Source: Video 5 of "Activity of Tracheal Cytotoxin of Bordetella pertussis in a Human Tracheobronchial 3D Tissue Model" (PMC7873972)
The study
The authors grow human airway mucosa models by co-culturing primary human tracheobronchial epithelial cells and fibroblasts on a porcine small intestinal submucosa scaffold at an air-liquid interface. They apply tracheal cytotoxin (TCT), E. coli lipopolysaccharide (LPS) or both to the apical side for 24 h and test the effects on the tissue.

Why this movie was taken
It is the mock control of the ciliary beating set, filmed after 24 h submerged with fresh mixed medium and no toxin; Video 1 is listed as the mock recording before treatment. The model was pinned in a dish in medium at 37°C and filmed from a selected area with a high-speed camera and a 40×/0.80 water immersion objective. Single grey-level panel, no fluorescent marker. Recorded for 10 s at 100 frames per second, 640 × 480 pixels; about half of the file's 1000 frames are distinct. No scale bar or clock; the dark spots and rounded objects are not identified by the paper.

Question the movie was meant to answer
Where in the field are cilia beating, and how do they move, after 24 h in medium without toxin?

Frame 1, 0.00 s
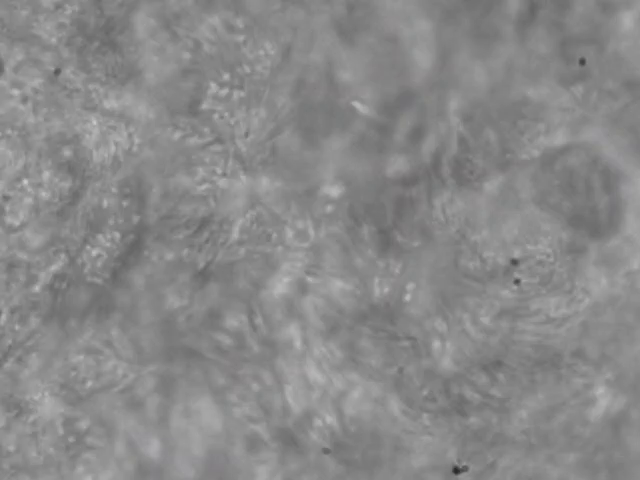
This is the apical surface of a human airway mucosa model, where primary tracheobronchial epithelial cells have matured above fibroblasts seeded in a collagen-rich scaffold. In such epithelia, ciliated cells stand among mucus- and fluid-secreting cells, with basal cells beneath as progenitors. Each ciliated cell carries a few hundred motile cilia. Axonemal dyneins burn ATP to slide microtubule doublets, and the sliding is converted into bending, typically around ten strokes per second, which clears mucus and trapped bacteria. In other airway preparations, tracheal cytotoxin, a peptidoglycan fragment, causes loss of ciliated cells. This tissue received only medium for 24 h, so it gives the baseline for judging toxin effects, including any effect of submersion itself.

The surface appears to have kept cilia, but in patches. Unlabelled contrast shows tufts of fine bright points, probably cilia seen near end-on, and bundles of fine, locally aligned streaks, probably cilia lying more sideways. In the close-up, one compact tuft borders a smoother area, which could be non-ciliated cells or cilia outside the focal plane of an uneven surface. The large rounded body may be a swollen or shed cell, or mucus. A single frame cannot show which cilia are beating; that needs the following frames.

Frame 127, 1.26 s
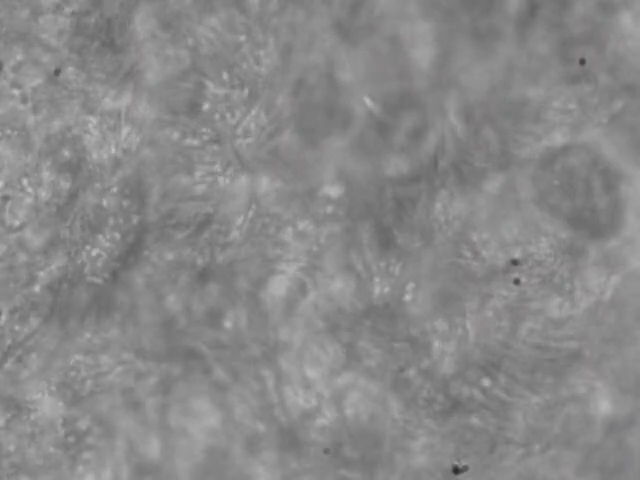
Ciliated cells are beating across much of this surface, so 24 h under plain medium has not stopped the motile machinery here. The cilia bundles rearrange from frame to frame, while the large rounded body and the paired bright points near the centre hold their places. That points to local bending rather than tissue drift. Near the upper centre, one bright streak, probably a cilium or a small bundle, tilts more steeply while staying in roughly the same place, as expected of something anchored at its base. Most patches flicker at about 12–18 strokes per second, averaging near 14.5, close to the 12 ± 3 reported for similar human tracheobronchial models at 37°C (PMC8765404).

Blurred streaks also come and go in the smoother central region, so at least part of it probably carries beating cilia outside the focal plane, which weakens the non-ciliated reading. The streaks point differently from patch to patch, perhaps because neighbouring cells differ in beat axis or phase.

A broad, faint, mottled shadow also drifts over the cilia beyond the lower central patch and toward it, probably an out-of-focus clump of mucus or shed cells carried above them. The dark spots sit at the same places in recordings of other tissue, so they belong to the optics and say nothing about transport.

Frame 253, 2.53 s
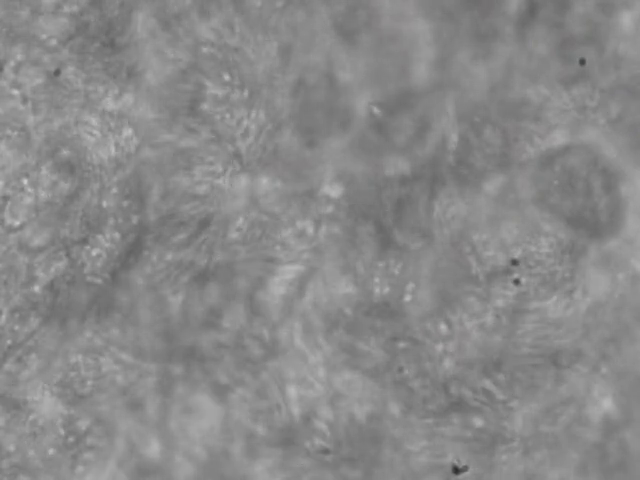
The ciliated cells keep beating, with no sign of a patch stopping or starting. The upper-centre cilium or bundle moves away from its earlier position, shows as little more than a bright point slightly to one side, then returns to nearly the same tilt before shortening again. That return strengthens the case for repeated bending about a fixed base; it beats about 12.5 times per second, so each glimpse of it comes from a different stroke.

In the central area, long, roughly parallel streaks sharpen and later soften without a lasting trend. This supports beating cilia there, probably lying sideways in focus during part of the stroke and pointing out of the plane at others. Known ciliary mechanics fit this: dyneins on opposite sides of the axoneme take turns, bending the shaft one way and then back.

The paired bright points beside them stay put and show almost no flicker at beat rate, so they are not sweeping tips; they could be immobile surface projections or adherent material. The mottled shadow meanwhile reaches the edge of the lower central patch, still on the same course. Cilia beat beneath it, so it is an object passing over them rather than a lasting change in the tissue.

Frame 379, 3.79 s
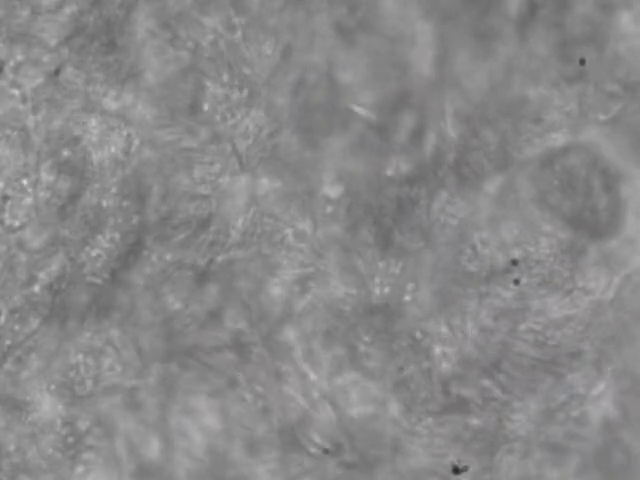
The ciliated cells keep beating, and no patch starts or stops. The upper-centre cilium or small bundle now lies flatter and longer in view: one end stays near where the bright point was, while the other reaches out to the side. This fits a shaft swinging about a fixed base. In motile cilia generally, basal bodies tied into the apical cytoskeleton provide that anchor, so dynein-driven bending pushes on the fluid instead of rocking the base.

In the central patch, the compact bundle breaks up, then streaks partly realign. Below it, long, gently curved streaks sharpen, probably cilia or bundles bent along the focal plane. Neither change is a lasting trend, so both fit different stroke phases.

The mottled shadow crosses the lower central patch and becomes narrower and darker, as an object would when it nears the focal plane. It covers roughly one width of the large rounded body each second, while that body and the paired points hold their places. Something is therefore moving over the tissue. Ciliary flow could be carrying it, but bulk movement of the medium could do the same.

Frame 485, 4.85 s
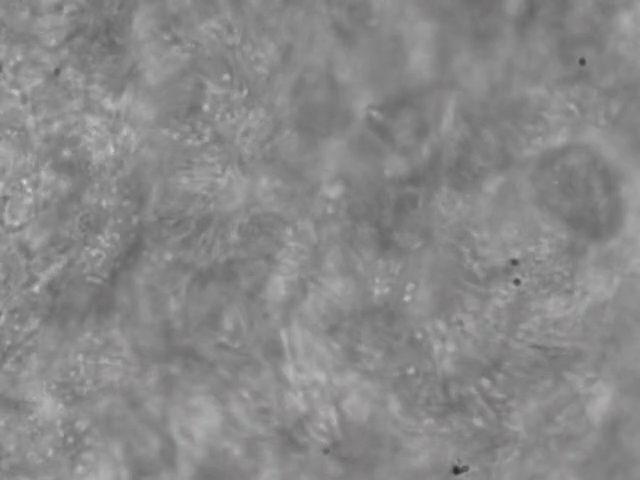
Beating continues, but not every surface projection takes part. In the lower central area, gently curved cilia or bundles give way to a blur, then to steeper, nearly parallel streaks that stay within the same patch. This again fits a ciliated cell's shafts bending through the focal plane over fixed bases. The upper-centre cilium or bundle disappears, returns and disappears again before ending as a short, bright point. Upright streaks beside it sharpen while it is still visible; those upright shafts beat nearer 14 than 12.5 times per second, so the two cannot stay in phase.

By contrast, the point cluster beside the paired points, and another beside the dark cleft to its left, largely keep their arrangement and barely flicker at beat rate. I would now soften the first note's end-on cilia reading for these clusters: they could be ciliary bases, microvilli or non-beating cilia.

The drifting mottled body passes over the central patch toward the smoother ground beside the cleft. From about 4.5 s a second, darker body comes into view beyond the lower-left tuft and starts along a nearly parallel course. Two objects sharing a heading make a common current above the cilia more likely.

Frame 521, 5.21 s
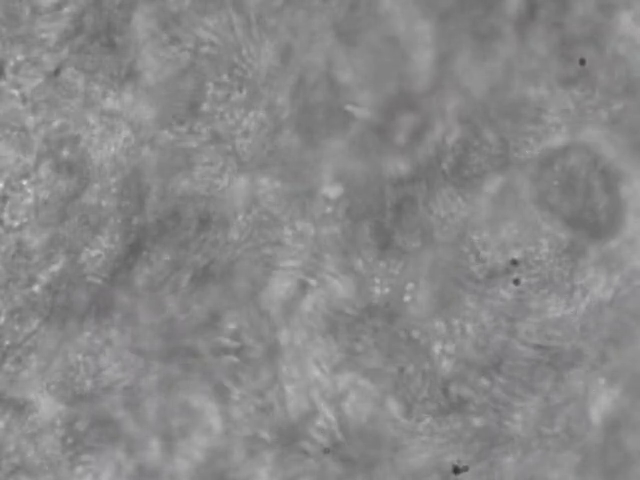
The ciliated cells keep beating, and the finer timing shows how fast the shafts move. In the smoother area left of the central patch, a thin oblique cilium or small bundle is visible at 5.02 s, sharp at 5.08 s, visible again at 5.12 s and nearly gone by 5.14 s. Nearby, short, nearly parallel streaks with bright ends then sharpen, probably tips of another group passing through focus. Changes within 20–40 ms fit dynein-driven bending at the roughly 15–18 strokes per second at which this ground flickers. This area now looks ciliated, at least in part, rather than bare.

The upper-centre cilium or bundle wavers and ends flatter, reaching farther from the dark ring beside it. In the tuft to its left, bright points partly give way to long, splayed streaks, so some points there probably are cilia seen end-on. The cluster beside the cleft barely changes, which supports non-beating projections there.

The first drifting body now shades the smoother ground beside the cleft, while the second, two-lobed and darker, slides past the lower-left tuft. Both keep the same heading, so the flow above the tissue is steady even though neighbouring patches share no visible wave.

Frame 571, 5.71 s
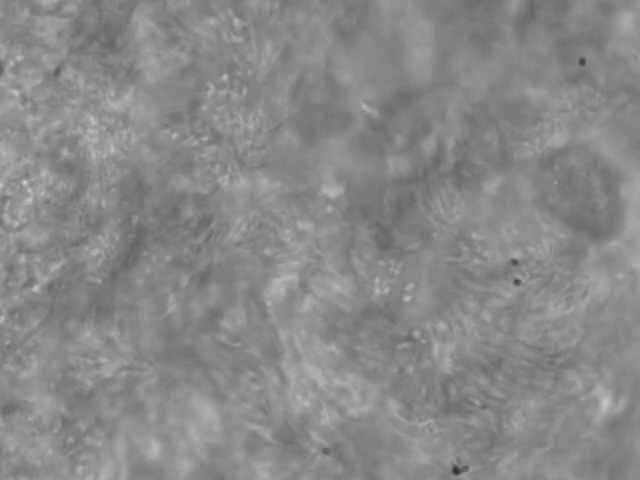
The ciliated cells keep beating, and the tuft at the lower left shows both ends of its stroke. Its tightly packed points open into splayed streaks, regroup as points and lengthen again, all in the same place. Some of those points are therefore probably tips or shafts of motile cilia seen near end-on, turning into streaks as dynein-driven bending lays the shafts over. At about 14 strokes per second here, this half second holds some seven strokes, so views taken 100 ms or more apart belong to different cycles.

In the smoother area to its right, fine streaks sharpen and vanish at changing angles, which further supports beating cilia there. The upper-centre cilium or bundle steepens by 5.38 s, flattens at 5.46 s and is steep again at 5.54 s, keeping one end near the same place.

The cluster beside the cleft again holds its pattern while its neighbours move, so non-beating projections remain its best reading. The two bodies drift on in parallel: the first past the upper end of the cleft, the second along the far edge of the lower-left tuft. The tuft beats on as the second goes by, so the passage neither stops it nor visibly snags on it.

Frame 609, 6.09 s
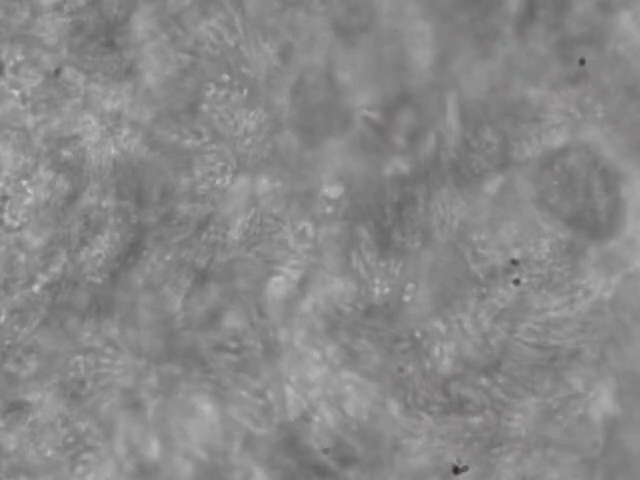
The ciliated cells keep beating, with neighbours still at different stroke phases. In the lower-left tuft, streaks give way to a blurred group of points by 5.90 s, then extend again toward the smoother area at 6.03 s. Just beyond them, parallel streaks show at 5.77 s, fade, and are sharp again at 5.96 s, when the tuft is mostly points. The tuft beats about 14 and the neighbouring ground about 15 times per second, so their phases must slip past one another and no fixed wave can link them.

The upper-centre cilium or bundle is seen flat at 5.84 s, steep at several moments from 5.90 to 6.03 s, and flat again by 6.09 s. A tall upright bundle comes into view beyond the dark ring, probably cilia bending into focus.

The cluster beside the cleft still holds its pattern. Short streaks beside the paired points lie along the edge of the other cluster, whose bright points stay fixed, so beating neighbours probably overlap it.

From about 5.95 s a third body, compact and dark, enters beside the lower end of the lower central patch as the other two move on. It is nearer focus than the first, with cilia beating around it.

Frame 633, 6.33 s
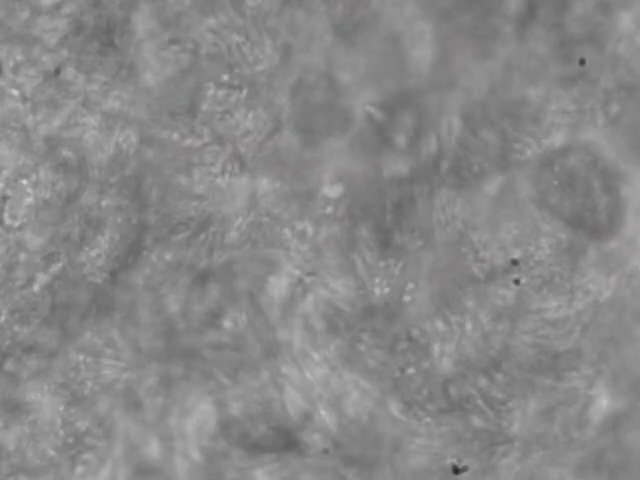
The ciliated cells keep beating while the third body crosses below the central patches. Its shadow slides past the lower end of the lower central patch toward the smoother area, compact and dark, at roughly two rounded-body widths per second. That is about twice the pace of the first body, and on a nearly parallel course. In nasal ciliated samples, bead speed depends on distance from the cilia (PMC5510807), so the two could ride at different heights in one ciliary flow, though a current in the dish is not excluded.

In the smoother area, oblique streaks are sharp around 6.09–6.13 s, lost by 6.17 s, sharp again at 6.25–6.29 s and faded by 6.33 s. In the lower-left tuft, long shafts extend toward that area at 6.17 s, blur, and extend again at 6.29 s. At about 14–15 strokes per second, these returns after 120–160 ms span roughly two strokes.

The two groups extend at partly different moments. The upper-centre cilium or bundle steepens by 6.13 s, shrinks to a point at 6.17 s and is a streak again by 6.21 s, probably as its shaft swings toward and away from the line of sight. The cluster beside the cleft still holds its pattern.

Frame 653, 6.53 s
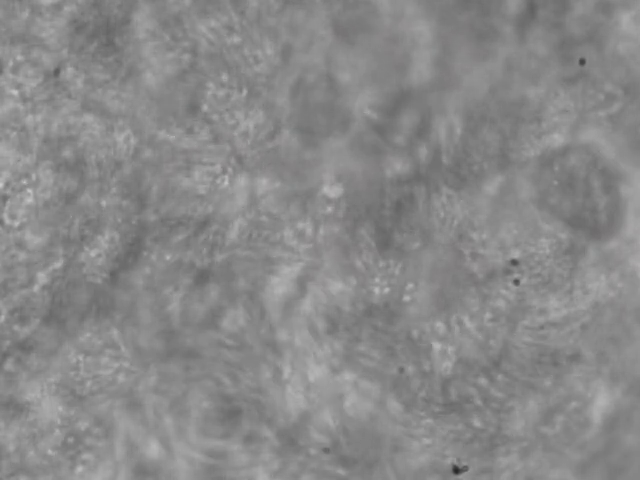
The ciliated cells keep beating, and the central patch repeats a stroke phase. Its long, gently curved shafts are sharp at 6.36 s, blurred at 6.40 s, sharp again from 6.43 s, narrowed to a few thin streaks by 6.50 s and blurred at 6.53 s. The lower central shafts flicker mainly at about 16 strokes per second, or 62 ms per stroke, so the roughly 130 ms between blurs spans two strokes. Patches a short distance apart therefore beat at their own rates.

In the smoother area, one thin oblique shaft appears sharply at 6.36 s and is gone by 6.40 s, probably a cilium crossing the focal plane during a fast part of its stroke. The upper-centre cilium or bundle lengthens, then shrinks to a faint point by 6.53 s.

The third body leaves the lower central patch and moves onto the near edge of the smoother area, keeping its heading. Its shadow shifts by many times a shaft's width while the paired points and the cluster beside the cleft hold their places, so this is an object travelling over the tissue and not a stroke-linked change in brightness.

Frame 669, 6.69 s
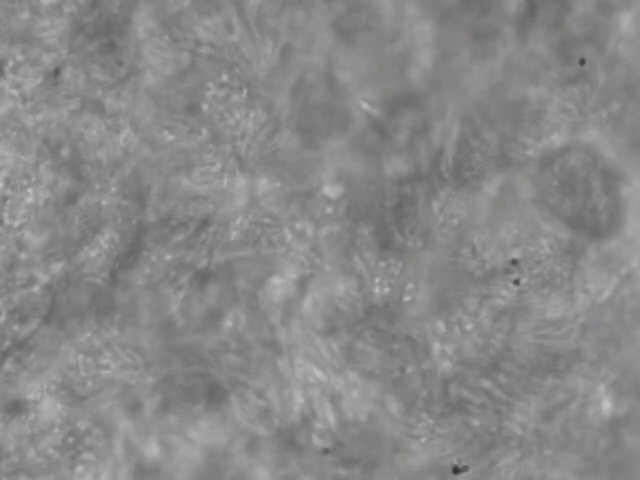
The ciliated cells keep beating, and the lower central patch repeats its stroke phase. Its shafts emerge from blur as slanted, nearly parallel streaks at 6.56 s, shift into a more broken pattern by 6.61 s, soften at 6.64 s and sharpen again at 6.69 s. At about 16 strokes per second, that return after 130 ms again spans two strokes, with shafts re-forming in between.

The upper-centre cilium or bundle grows from a faint point into a long, steep streak, then lies flatter, probably as bending carries the shaft through the focal plane.

Short streaks flash beside the cluster near the paired points, but they stay within the adjoining beating patch, while the cluster's bright points neither move nor flicker with them. That favours beating neighbours at the edge of a non-beating group; microvilli or immotile cilia on a cell whose neighbours are ciliated would look like this.

The third body keeps sliding into the smoother area, toward the lower-left tuft and the cleft. Its shadow stays dark through about two strokes of the cilia around it, so shading by the strokes themselves cannot explain it.

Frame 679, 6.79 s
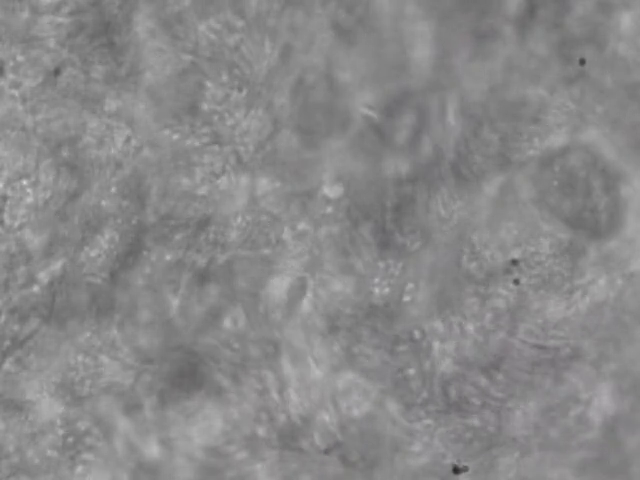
The ciliated cells keep beating, and the upper-centre cilium or bundle shows a stroke almost frame by frame. It lies oblique at 6.68 s, is a point at 6.70 s, curves into a small arc at 6.72 s, is oblique at 6.74 s, shrinks to a ring-like arc at 6.76 s and is oblique again by 6.78 s. Two strokes therefore fit into about 100 ms here, faster than its usual 12.5 per second, so its rhythm may vary or several shafts in the bundle may overlap. The curved shape supports a shaft that bends along its length, as dynein-driven sliding would produce, rather than a stiff rod pivoting at its base.

In the smoother area, an oblique streak fades by 6.72 s and a similar one is sharp at 6.78 s, in step with the roughly 18 strokes per second measured there. In the lower-left tuft, long shafts soften at 6.72 s and extend again at 6.76 s, close to the 70 ms expected at 14 strokes per second.

The third body's shadow is now compact and rounded within the smoother area, its outline clearer than before. The cluster beside the cleft still holds its pattern.

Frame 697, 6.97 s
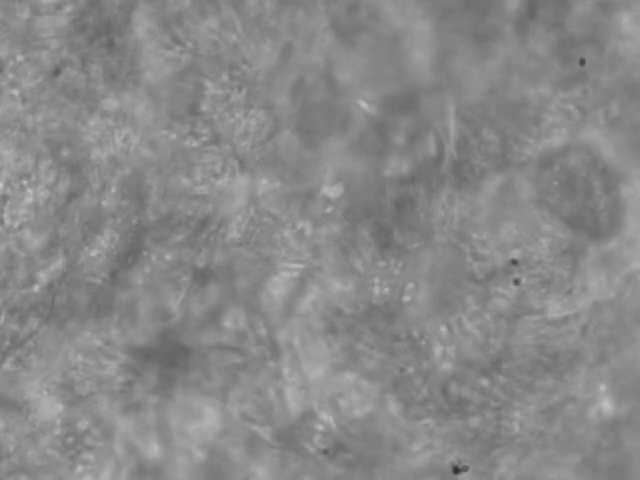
The ciliated cells keep beating, and a thin shaft in the smoother area now gives a clear rhythm. The oblique cilium or bundle there is sharp at 6.78, 6.84, 6.90 and 6.96 s, with the same tilt each time, and weak or broken up between. One return every 60 ms means about 17 strokes per second, within the fast part of the range on this tissue. A group bordering the area has short, stacked, nearly level shafts that are sharp at 6.82 s and again at 6.97 s; at about 15 strokes per second that gap holds two strokes.

The third body moves through the smoother area toward the cleft, its rounded shadow shifting steadily while shafts around it keep their rhythm. Its course has stayed nearly straight since it entered, as expected of an object in a steady stream over the epithelium.

Beyond the dark ring, the upright bundle fades and lengthens again by 6.97 s, probably as its shafts bend back into focus. The paired points and the cluster beside the cleft hold their places.

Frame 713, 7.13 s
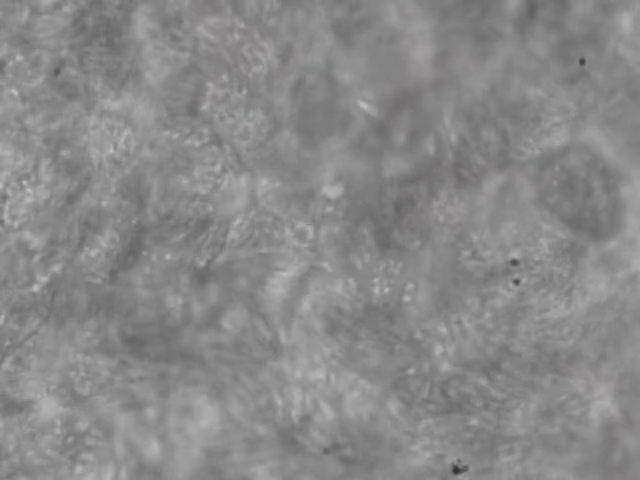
The ciliated cells keep beating under an object that is passing over them. The third body's shadow lies in the smoother area at 6.97 s, moves on toward the cleft and turns paler and more stretched by 7.13 s. Because it advances in step with its earlier track, the fading where it lay is mostly the body leaving, and the paleness probably comes from a change in its depth or a tumble. A loose mucus clump or shed cell would fit.

The thin oblique cilium or bundle beside it is clear at 6.96 s but only a soft bright patch by 7.00 s, probably because its shaft left the focal plane within about 40 ms. Toward the central patch, new oblique shafts lengthen by 7.13 s. The upper-centre cilium or bundle nearly vanishes at 7.04 s and is oblique again by 7.06–7.08 s, while the tall bundle beyond the dark ring is reduced to shorter, tilted streaks. These sites change out of step.

The cluster beside the cleft and the paired points hold their places.

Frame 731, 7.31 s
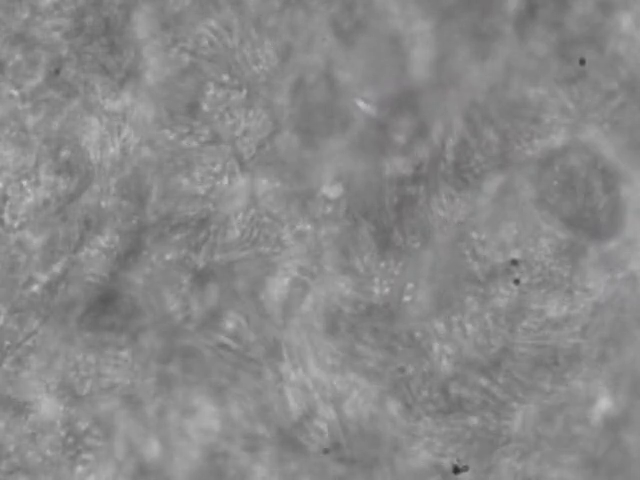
The third body reaches the cleft while the ciliated cells keep beating. Its shadow is pale at 7.13–7.22 s, then darkens and compacts from 7.25 s beside the lower end of the cleft, exactly where its track from the smoother area leads. One travelling body therefore explains both the shadow that left the smoother area and the one that builds here. Cilia bending in and out of the light path would recur in place at beat rate and would not follow a path. Its return to dark probably reflects a change of depth or orientation.

In the lower central patch, long shafts show at 7.19–7.22 s, soften by 7.28 s and are long, slanted and nearly parallel again at 7.31 s. At about 16 strokes per second, that 90–120 ms covers one and a half to two strokes. The upper-centre cilium or bundle is seen flatter, shorter and oblique again within the interval.

The paired points and the cluster beside the cleft stay put, so the tissue is not being carried along.

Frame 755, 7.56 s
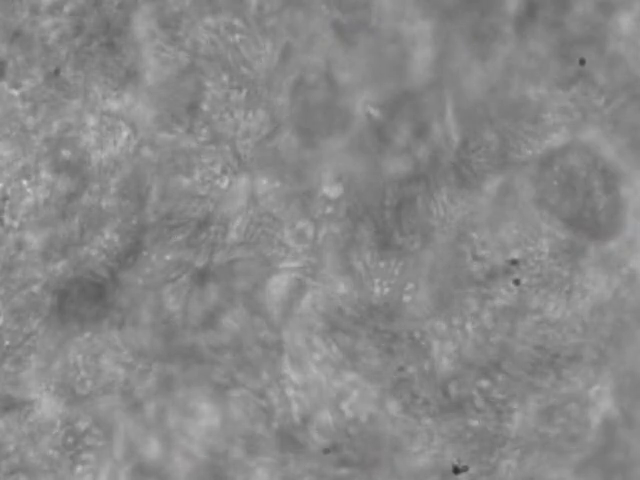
The third body travels across the lower end of the cleft, dark, compact and rounded, and is carried on toward its far side. It keeps the heading it has held since it entered, at about one and a half to two rounded-body widths per second. The rounded body, paired points and cleft cluster stay put, which rules out drift of the whole tissue. The slower first body, far ahead on a parallel course, is leaving view beyond the tufts. Shared direction is what a stream driven by the cilia would give, but convection or residual flow of medium could also push everything one way. Loose mucus or shed cells remain the likeliest cargo.

The third body keeps moving over the cleft, where little beating is seen, so it does not need a shaft directly beneath it at every point; it could ride in fluid set in motion by neighbours.

Beneath and around it, the ciliated cells beat. The upper-centre cilium or bundle lies flatter at 7.35 s, nearly disappears by 7.43 s and is flatter again at 7.47 s; at about 12.5 strokes per second this spans one to two strokes.

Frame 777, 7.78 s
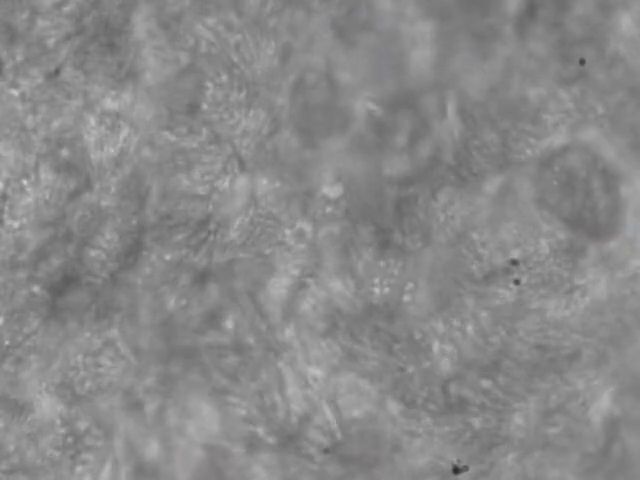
The third body moves on from the lower end of the cleft to its far side. Its shadow is dark and rounded through 7.63 s, then the middle lightens from 7.67 s and only the leading side stays dark by 7.78 s. The whole shadow keeps advancing as it lightens, so this is a change in depth or orientation during travel and not a fade in place. A mucus clump or shed cell rolling in the stream would do this.

The ciliated cells beat on. In the lower central patch, long shafts blur at 7.63 s, reappear, blur at 7.74 s and are steep and sharp again by 7.78 s; at about 16 strokes per second, the 110 ms between blurs holds nearly two strokes. Beside the paired points, the streaks seen at 7.56 s are gone by 7.78 s while the cluster's bright points keep their pattern, again favouring beating neighbours at the edge of a non-beating group.

The cluster beside the cleft keeps its layout but looks softer than at the start, probably because the tissue there has settled slightly out of focus.

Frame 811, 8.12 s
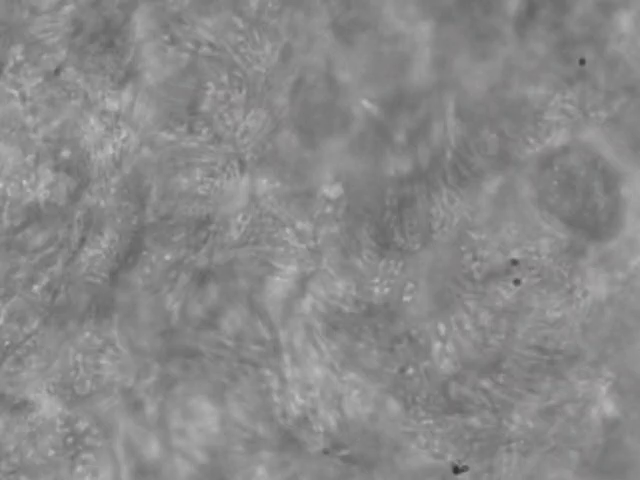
The third body crosses onto the surface on the far side of the cleft. Its last dark remnant shrinks from 7.84 s, but from about 7.92 s a rounded outline lies just ahead on the same track, over bright points that were visible there at 7.78 s and are now veiled. The body has therefore moved on and changed in appearance, rather than clearing away. Curved and then long streaks appear around it by 8.12 s. The ground there flickers at about 14 strokes per second before the body arrives, so some streaks are probably cilia seen past its edge, though the body's own blurred rim could add others.

This is sustained transport over ciliated and quiet ground alike. What remains unsettled is the drive: ciliary flow is likely, but bulk movement of the medium is not excluded.

The cluster between this area and the cleft keeps its layout while its neighbours change, so most of its points still look non-beating. Beside the dark ring, the upper-centre cilium or bundle changes tilt but stays visible, while the tall bundle beyond the ring fades by 7.89 s and is upright again by 8.12 s.

